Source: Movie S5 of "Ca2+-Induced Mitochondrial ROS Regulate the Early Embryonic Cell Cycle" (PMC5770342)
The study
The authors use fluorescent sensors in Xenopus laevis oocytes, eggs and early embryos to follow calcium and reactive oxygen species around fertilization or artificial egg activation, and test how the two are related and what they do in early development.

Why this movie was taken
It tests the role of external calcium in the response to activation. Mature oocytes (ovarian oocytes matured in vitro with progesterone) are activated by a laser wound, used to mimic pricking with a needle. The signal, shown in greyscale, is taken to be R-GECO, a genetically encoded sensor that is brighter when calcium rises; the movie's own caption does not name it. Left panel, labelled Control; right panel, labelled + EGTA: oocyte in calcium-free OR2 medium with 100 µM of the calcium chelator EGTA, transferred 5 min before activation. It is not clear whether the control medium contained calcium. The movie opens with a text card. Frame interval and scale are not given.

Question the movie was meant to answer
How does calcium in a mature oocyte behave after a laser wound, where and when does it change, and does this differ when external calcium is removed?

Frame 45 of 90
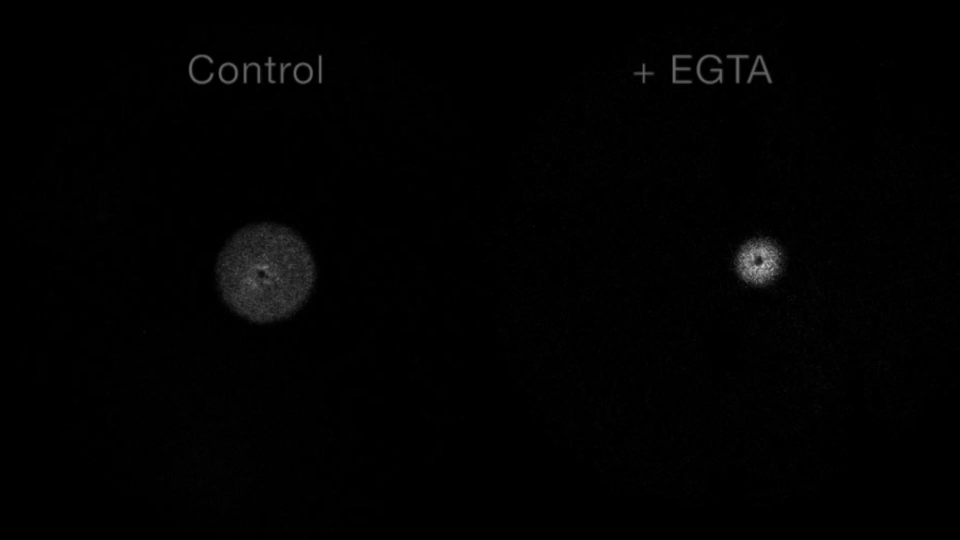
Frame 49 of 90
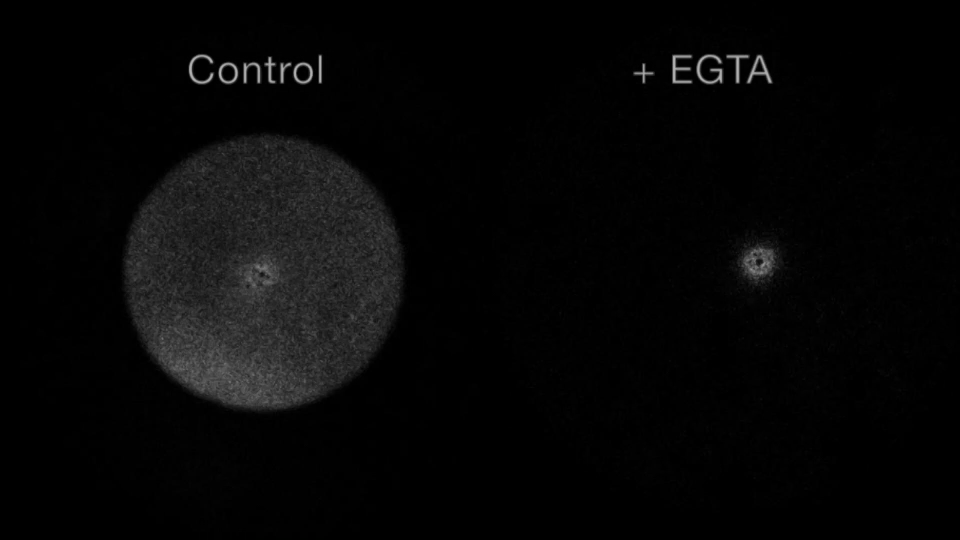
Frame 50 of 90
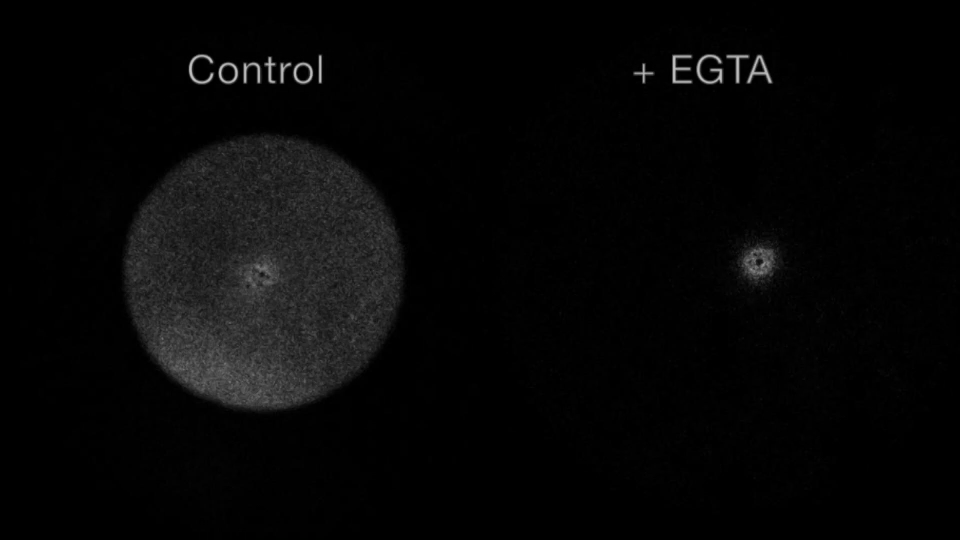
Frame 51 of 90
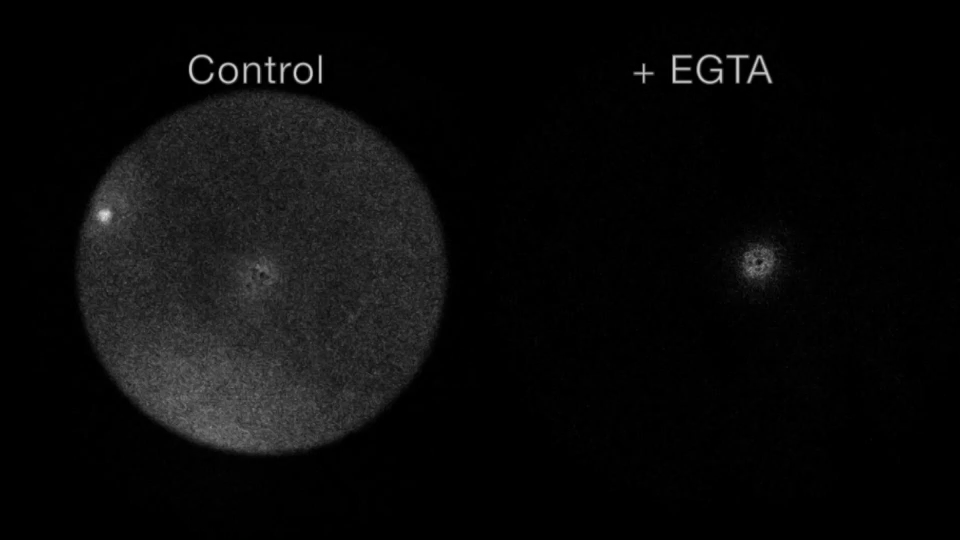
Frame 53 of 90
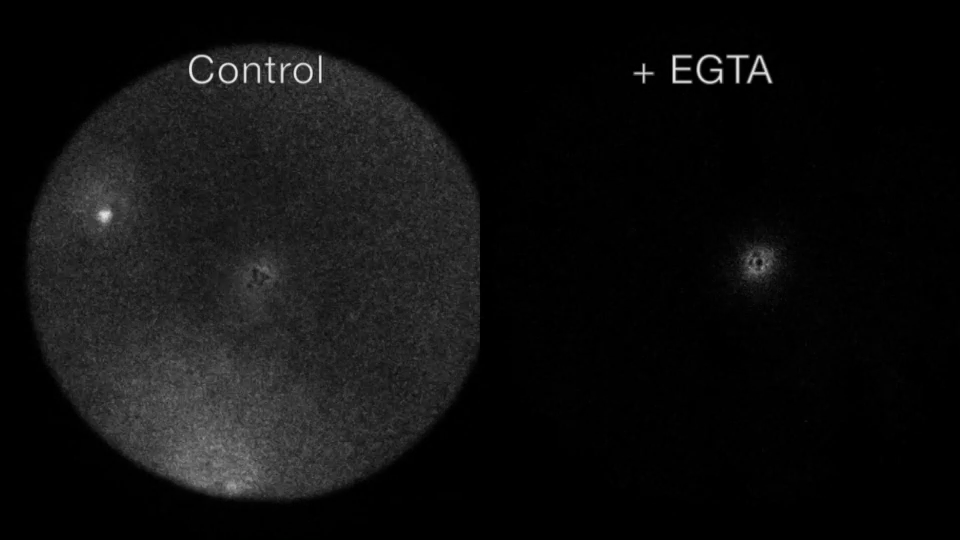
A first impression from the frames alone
With EGTA the first response looks like an aborted wave: a bounded patch that retreats. Seen: at frame 45 the EGTA-treated oocyte has a bright, round patch about half as wide as the control's. In the next recorded image the bright patch is smaller rather than larger, while only a faint graded halo spreads. Known: an excitable medium needs a seed above a critical size or strength before a travelling wave takes off. Inference: stores near the wound may release without external calcium, but form a seed too small or too brief to recruit the next stores. Entry would then enlarge the nucleus rather than supply the wave itself. Direct laser release of stored calcium followed by diffusion would look similar.

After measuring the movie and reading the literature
Calcium flash at wound, but no wave
In the one frog oocyte filmed with external calcium removed, a laser wound still lit up a small bright disc of calcium-sensor signal that shrank slightly and faded while a faint haze spread, and the movies cannot tell why it did not become a wave.

The decisive tests (graded wounds, IP3 uncaging, emptied stores, repeats in EGTA) cannot be run here, so what stops the wave is untested.

A laser wound normally sends a calcium wave across a mature Xenopus oocyte: 10 of 10 wave-competent oocytes in the other movies, and the control here. The paper says EGTA inhibits this wave completely. The travelling wave is indeed gone in the one EGTA oocyte, but the wound is not silent.

In the first image after wounding there is a bright, round disc of about 26 px radius, against 50 px in the control. In the next image its half-maximum radius falls from 20 to 17 px and its brightness from 102 to 64. This retreat is one small step; at the lowest thresholds the outline later widens again. Meanwhile a faint halo spreads, its squared radius rising about linearly while total signal, after losing 35%, stays near constant and then slowly falls. That resembles passive spreading. A mature mCherry oocyte shows a fixed halo but no such disc, so the disc is probably calcium; part of the halo may not be.

The reader suggested a seed too small or too brief. One comparison bears on size: in Movie S8 a control's first disc was 27.5 px, dimmer on screen than EGTA's, and grew to 84 px in the next image. But it is one oocyte, slightly larger, and already a growing wave. Larger discs failed with IP3 phosphatase and in an immature oocyte, whose release machinery differs. A critical size is therefore weakened, not excluded. Briefness and excitability were not measured. Whether entry enlarges the nucleus is also open: first-image radii vary from 27 to 90 px in full-scale wave-competent oocytes, and the time since wounding is unknown.

The disc's edge is as sharp as a control front, which fits a brief regenerative release, but a saturating sensor would look the same. A disc also appears with IP3 phosphatase, so leak from damaged stores or remaining entry explains it as well. Neither other non-wave disc retreated at once; the immature one grew to 70 px and then collapsed to 42, the clearest abortive event.

Fig. 2 and the passages read do not describe or plot these discs. Abortive waves below the IP3 threshold are known in Xenopus oocytes. This is a single-oocyte case of a known kind. Its useful point is narrow: in the published EGTA example the wave is lost while a local response stays. Whether the control had external calcium is unclear.

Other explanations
(1) True aborted regenerative wave (about 30%). For: plateau with a front as sharp as control, early fall. Against: sensor saturation and black clipping also sharpen edges; outward travel was never recorded in EGTA; disc also with IP3 phosphatase. The immature oocyte shows growth then collapse (56, 68, 70, 63, 53, 42 px), a clearer abortive case, n=1.
(2) Residual entry (about 12%): 100 uM EGTA for 5 min may leave calcium below the vitelline envelope. For: slow haze. Against: signal is greatest at once. Not excluded.
(3) Sensor or laser artefact (about 5%). For: mature mCherry oocyte gains a wound halo, about 2x at 8-20 px, 1.1-1.4x at 28-44 px, so some of the faint halo may be this. Against: the disc goes from about 1 to 130 grey levels and decays; mCherry at the wound stays high.
(4) Different wound depth, expression or gain (remainder): cannot be ruled out for n=1.
Entry enlarging the nucleus (the reader's idea): neither shown nor excluded. First-image radius minus later step per image varies: S5 49.5 v about 42; S6 40.6 v about 30; S3 mature 90.5 v 47; S8 27.5 v 56. The positive excesses would fit a finite nucleus, the S8 deficit a late start; timing within the first interval is unknown. S7 oligomycin accelerates (+12, +23, +30), against a uniform lag-free start.

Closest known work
Nearest opened: PMC4300085, a modelling paper on abortive versus propagating calcium waves; it states that Xenopus oocytes with caged IP3 give abortive waves just below the IP3 threshold (citing Parker and Yao 1996) and puffs, abortive and propagating waves as IP3 rises (citing Marchant 1999). Same: local release that dies out in Xenopus oocytes. Left as new: only a wound-made disc in one mature oocyte in EGTA.
PMC3227640 (opened): maturation lowers the IP3 threshold and ER patches start waves; no wound or external-calcium test in passages read.
PMC5256882 (opened): external calcium needed for fertilization, sperm fail to penetrate the envelope; no wound imaging in passages read.
PMC4227238 (opened): review; the passages returned were not relevant.
PMC1171599 (Marchant 1999): tried, not in the open collection.
Eight searches (19, 20, 21, 26, 27, 33, 34, 38) showed no title or opening on a residual wound disc in EGTA; older, closed wound and egg-activation papers could not be checked.

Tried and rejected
Repeated video frames as time points: rejected. Saturation: none. Shrinkage as threshold effect: present at thresholds 15-40 and in half-maximum radius, but reversed later at threshold 10 and nearly so at 15. mCherry-like artefact: rejected for the disc, not for all of the halo. Sharp edge as proof of a regenerative front: not accepted. My earlier claims that first-image size plainly does not decide escape and that controls show no lag or nucleus were too strong: the first rests on one oocyte, and S3, S6 and S7 oligomycin do not fit the second. The crop in a check missed the patch and was not used.

